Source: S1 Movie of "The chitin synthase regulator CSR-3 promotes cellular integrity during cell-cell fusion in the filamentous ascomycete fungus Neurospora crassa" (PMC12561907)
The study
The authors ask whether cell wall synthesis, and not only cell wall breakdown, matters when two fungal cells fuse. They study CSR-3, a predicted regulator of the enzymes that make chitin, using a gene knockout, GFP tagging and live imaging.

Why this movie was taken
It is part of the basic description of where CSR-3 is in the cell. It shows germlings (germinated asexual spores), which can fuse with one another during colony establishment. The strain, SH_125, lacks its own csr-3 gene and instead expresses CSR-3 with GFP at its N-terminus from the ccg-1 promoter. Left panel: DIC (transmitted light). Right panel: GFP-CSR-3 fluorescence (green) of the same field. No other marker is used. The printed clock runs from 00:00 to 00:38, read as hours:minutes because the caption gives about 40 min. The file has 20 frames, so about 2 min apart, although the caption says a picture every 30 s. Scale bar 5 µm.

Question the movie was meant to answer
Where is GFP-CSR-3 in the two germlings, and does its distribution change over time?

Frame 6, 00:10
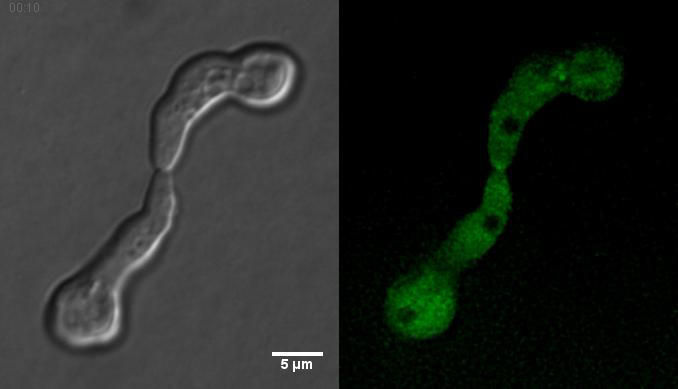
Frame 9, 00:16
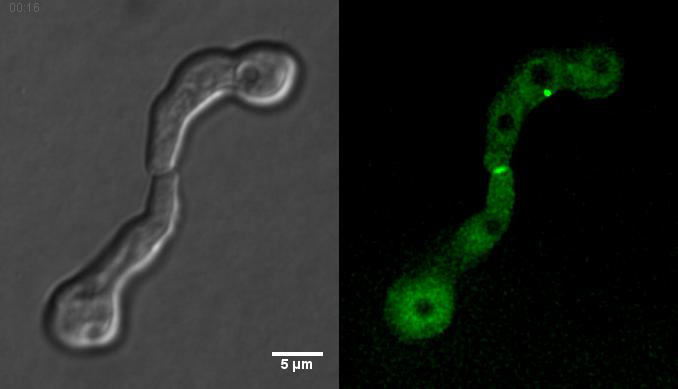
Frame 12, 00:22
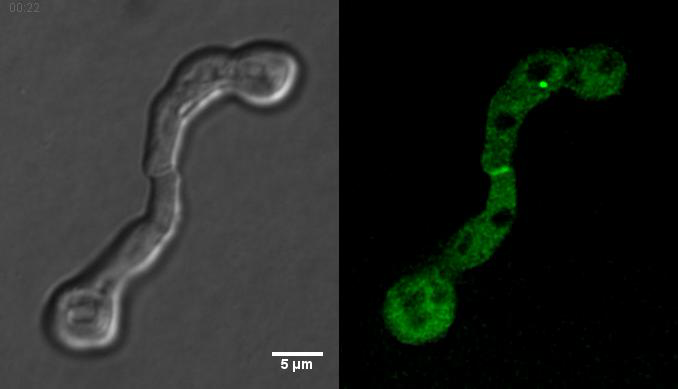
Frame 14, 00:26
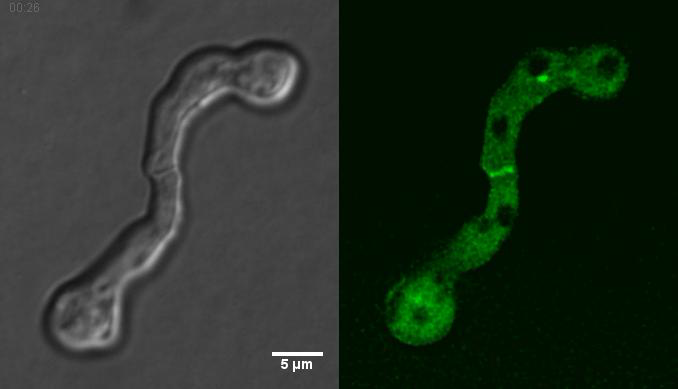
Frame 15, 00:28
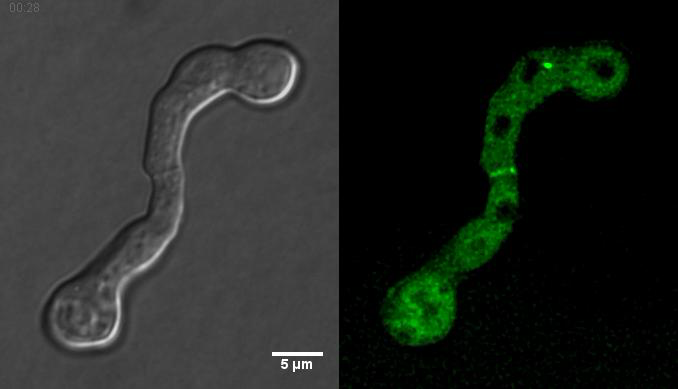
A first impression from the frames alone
CSR-3 is recruited strongly by contact, not by tip growth, and leaves again after about 20 minutes. Seen: both tips advance and close the gap with almost no CSR-3 cap, apart from one crescent at 00:02. After touching at 00:10, GFP-CSR-3 forms a dot (00:12), then a band (00:16) that peaks at 00:18, then a thinner line that is nearly gone by 00:34. The band starts as a point and lengthens as the contact face widens. Inference: the trigger is contact, or the wall stress or damage it brings, rather than extension itself. The regulator would then support a timed phase of wall building or reinforcement during fusion. Chitin synthesis itself is not reported by this marker.

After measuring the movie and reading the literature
Chitin-synthesis regulator gathers where fungal cells touch, then leaves
In the one pair of Neurospora germlings filmed, the chitin-synthase regulator CSR-3 gathers where the two cells touch, widens from a dot to a band and is gone about 24 minutes after contact, which is what the source paper itself reports for this same pair.

What is untested comes first. This movie has one pair, one plane and no marker for pore, membrane or chitin, and no tips touching an inert object. It cannot show what triggers CSR-3 or what CSR-3 does.

What is seen, in 1 of 1 pair: the tips touch at 00:10. The contact-plane GFP ratio is 1.61 then, barely above control planes in the cytoplasm (1.47). It is clearly above from 00:12 (2.16), about 4 at 00:18 (clipped), 2.10 at 00:32, and back at control level at 00:34 (1.33 against 1.32). The bright length grows from 0.1 to about 2.2 µm. The fall is uneven, with a second rise at 00:24 and a single edge spot at 00:30. Two brighter ends appear only at 00:26-00:28, so the ring itself rests on the paper rather than on this plane.

The tips are mostly free of CSR-3 before contact, but not always: the upper tip has a crescent at 00:02 (rim/flank 1.50) and the lower tip may brighten at 00:00.

The interpretation is partly supported. Strong recruitment follows contact. Contact alone is not enough, however: with MAK-1 inhibited, pairs usually touch, about 90% fail to fuse, and CSR-3 appears only briefly in about 41%. In ordinary conditions about 82-84% of pairs were scored positive. Damage remains a possible contributor, because CSR-3 goes to enzyme wounds and to tomatine-treated tips. Wall reinforcement is inferred from increased lysis in the mutant and rescue by sorbitol. Against the simplest version, CHS-2-GFP was not detected at the fusion point, and CSR-3 arrives there without CHS-2.

One of my own measurements failed its repeat. A narrow window suggested that cytoplasmic brightness equalised between the cells as the band left; a wider window shows only a small drift, 1.19-1.32 to about 1.11. A DIC line persists at the junction. So fusion is not directly shown here. A septum is unlikely because the germling septum starts at the edges and contracts.

The finding is in the source paper. Fig 2A shows this pair with dot, band, two-ended band and loss, and the text makes the same contact-not-growth argument, citing S1 Movie. The nearest other paper opened, PMC13075794, describes SO at contacts, not CSR-3. Only the single pre-contact crescent is left over, and one frame in one pair cannot carry a claim.

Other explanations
1) Wall or membrane stress at the contact recruits CSR-3 (about 30% as a contributor; not exclusive). For: it goes to enzyme wounds and leaves, and to tips after tomatine. Against: the authors state MAK-1 does not join it at wounds, unlike at fusion sites. Untested in this movie.
2) Passive overlap of two tips or thickness (about 3%). Against: contact ratio up to about 4 versus at most 1.58 in control planes; loss while the junction stays; GFP-CSA-1 and GFP-CSA-2 show no contact signal (S1A,B). A cytosolic-GFP control was not seen.
3) Focus, bleaching or display scaling (about 4%). Against: within-frame ratios and cytoplasm still visible after loss. Single-frame focus changes are not excluded.
4) Septum at the junction (about 4%). For: a persistent DIC line at 00:38. Against: a germling septum starts as two edge spots and contracts within about 14 min (Fig 3E,F), whereas this signal starts as a central dot and widens.

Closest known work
PMC12561907 (opened; source): same pair and same claim, with mutants and counts. Left over: only minute-by-minute ratios and the brief pre-contact crescent. PMC13075794 (opened, passages): SO alternates between approaching tips, then accumulates at contact; the MAK-1 pathway is tied to contact recognition and growth arrest. Same place and stage, different proteins; no CSR-3 passage returned. PMC4238974 (not opened; abstract): MAK-2/SOFT tip oscillation about every 8 min before contact; different proteins.

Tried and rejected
Fixed-box contact measure mixed tips with contact; replaced by a tilted interface line. A check failed on segmentation. Duplicate frames excluded. Absolute intensities not used. Narrow-window cytoplasm equalisation was not upheld by the wider window and was dropped as evidence. Control planes before contact (up to 3.13 at 00:00) are not usable because the reference windows then include gap or tip. S2 Movie is a wound comparison, not a contact replicate. Searches found no earlier CSR-3 contact report.

